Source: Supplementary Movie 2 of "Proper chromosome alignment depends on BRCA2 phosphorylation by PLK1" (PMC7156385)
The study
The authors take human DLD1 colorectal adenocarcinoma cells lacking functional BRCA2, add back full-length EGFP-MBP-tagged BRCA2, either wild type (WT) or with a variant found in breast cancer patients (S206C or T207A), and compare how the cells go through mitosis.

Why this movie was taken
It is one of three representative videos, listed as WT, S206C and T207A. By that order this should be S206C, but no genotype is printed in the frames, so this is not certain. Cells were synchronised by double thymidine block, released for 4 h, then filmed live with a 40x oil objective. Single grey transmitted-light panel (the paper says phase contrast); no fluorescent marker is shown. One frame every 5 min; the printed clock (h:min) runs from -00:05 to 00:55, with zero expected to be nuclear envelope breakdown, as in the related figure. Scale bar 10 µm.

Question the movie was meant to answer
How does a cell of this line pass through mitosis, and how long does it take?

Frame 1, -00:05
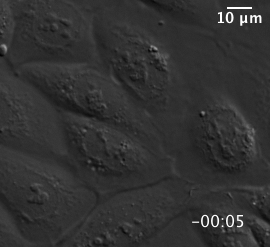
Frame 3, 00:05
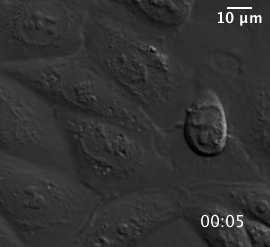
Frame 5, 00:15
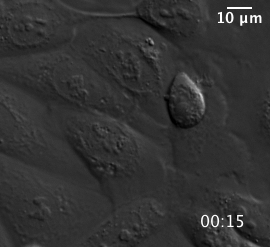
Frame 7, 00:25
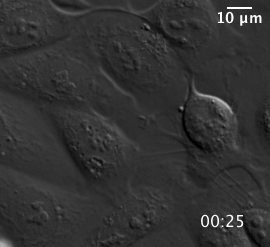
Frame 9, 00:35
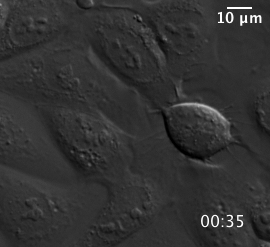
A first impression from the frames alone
The cell body rounds well before its lamella withdraws. Seen: the body is steep and compact by 00:05-00:10, yet a thin nucleus-free sheet stays spread around it until about 00:20-00:30 and is mostly absorbed only by 00:35. The body widens from about 16 to 21 µm between 00:15 and 00:25 as the sheet shrinks. Known: cortical contraction and adhesion loss usually overlap in early mitosis, and cells that cannot round can have trouble capturing chromosomes. Inference: cortical rounding and adhesion disassembly are uncoupled here, so for 20-30 min the spindle may sit in a smaller, pulled body before the lamellar cytoplasm arrives. The reverse is also possible, with a long prometaphase simply giving more time for tugging.

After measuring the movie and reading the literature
Dividing cell rounds before its skirt pulls in
In one dividing bowel-cancer cell (1 of 3 filmed) the middle balled up 10 to 15 minutes before the thin outer skirt was pulled in and the ball grew larger; the movie has no markers to show why, or whether it affected chromosome division.

Most of what would explain this finding could not be tested: the movie has no membrane, adhesion or DNA marker, no depth information, and one mitotic cell. What follows concerns that 1 cell, out of 3 filmed in the paper.

To divide, a spread cell must tighten its cortex and let go of the dish. Here the two are visibly staggered. The body shrinks from 473 µm² at 0 min to 259 at 15 while a thin sheet, traced at about 765 µm², stays spread beside it; the sheet is about 198 µm² at 25 and 59 at 30. At 20 min its edges run into the body, and retraction fibres then radiate outwards. It holds no nucleus of its own. I take it as this cell's lamella, though a neighbour's is not excluded. The observation is confirmed.

The body grows to 427 µm² at 25 min. To have held its later volume at 15 min it would need to be 23-42 µm tall, against a short axis of 14.8 µm, and mitotic swelling is only 10-30%. Inflow from the sheet is thus a reasonable inference. Several measurements go against a simple story. The same volume formula gives 6412 µm³ at 0 min, above the 5305 at 45, so the doubling is rough. Body area falls again from 444 to 379 µm² after 35 min. Traced sheet area rises between 10 and 15 min, and at 5 min its edges are near noise.

The claim of a spindle confined for 20-30 min is not supported. The body is full-sized by 25 min, and a nuclear outline, judged by eye, seems to last to about 10 min, so overlap was probably 10-15 min or less. No spindle was seen. Prolonged mitosis is an unlikely cause, since withdrawal is nearly done 20 min before division.

The other movies do not repeat it: 0 of 2. The T207A body keeps a constant area from 15 to 25 min (ratio 1.00) and shows no comparable sheet, though it touches the frame edge. The WT clip starts too late to test. Nothing links this to S206C.

Fig. 4d prints this same cell as S206C, with its small teardrop at 15 min and large skirted body at 30, but crops most of the sheet; the passages and supplements searched do not discuss it.

The nearest paper opened describes margins retracting before the body rounds, and flat cells when adhesions persist. Contraction and adhesion loss are already known to separate. What remains new is a reversed order in one cell, and an unavailable classic paper may cover even that.

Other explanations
1. Sheet belongs to a neighbour: about 12%. For: edges overlap neighbours and are near noise at 5 min. Against: no nucleus, edges merge with the body at 20 min, fibres. Not decidable without a membrane label.
2. Ordinary variation unrelated to S206C: about 85%, compatible with the best explanation. For: 1 of 3 cells, T207A does not show it. Against: no population data either way.
3. Printed zero precedes envelope breakdown: about 70%, also compatible. For: nuclear outline at 0, 5 and probably 10 min. Against: by eye, 5 min sampling, no DNA marker. It would shorten the overlap with the spindle, not the order.
4. Long prometaphase gives more time for tugging: about 5% as cause of the order. Against: withdrawal nearly complete by 30 min, division at 50.
5. Body merely reflattens and re-rounds, without inflow: about 20%. For: area falls 444 to 379 µm² after 35 min. Against: height needed at 15 min, 23-42 µm.
6. Focus or splicing artefact: about 3%; no repeats, edges sharp.

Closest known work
Nearest opened: PMC9106588 (passages). Adhesions shrink, margins retract, fibres form, then the body rounds; phospho-inhibitory kindlin mutants keep adhesions and stay flat. Same: lamella withdrawal is a separable step. Different: its stated order is margin first, body last. Left as new: only the reversed order in 1 cell without an adhesion manipulation.
PMC3763371 (passages): HeLa rounding starts about 6 min before breakdown and lasts 13.6 min; adhesion loss is on time without Ect2, so contraction and adhesion loss are already known to separate. Different: opposite arm perturbed.
PMC5778756: HeLa kept flat in mitosis by active Rap1; artificial.
PMC6122981: adhesion remodelling begins in G2; blocking it inhibits rounding.
PMC10165398: rounding with retraction fibres in mitosis and detachment.
PMC7423972: review; 10-30% swelling.
Not available: PMC276063 (margin retraction in mitotic rounding) and PMC2172639 (RhoA in rounding); the first may already describe this.

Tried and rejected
Automatic outlines leaked at frames 5 and 8 here and failed in 4 of 6 Movie 1 frames, so WT has no size control. Phase-correlation drift was unreliable; neighbour tracking replaced it but neighbours disagree. The 20 min sheet polygon included the body. Spheroid volume failed at 0 min (6412 µm³), so a height bound was added. My first report called the volume doubling more firmly than that allows and said the skirt was in before the spindle could act; both are withdrawn. Two classic papers could not be opened. Nine searches covered titles and abstracts only.

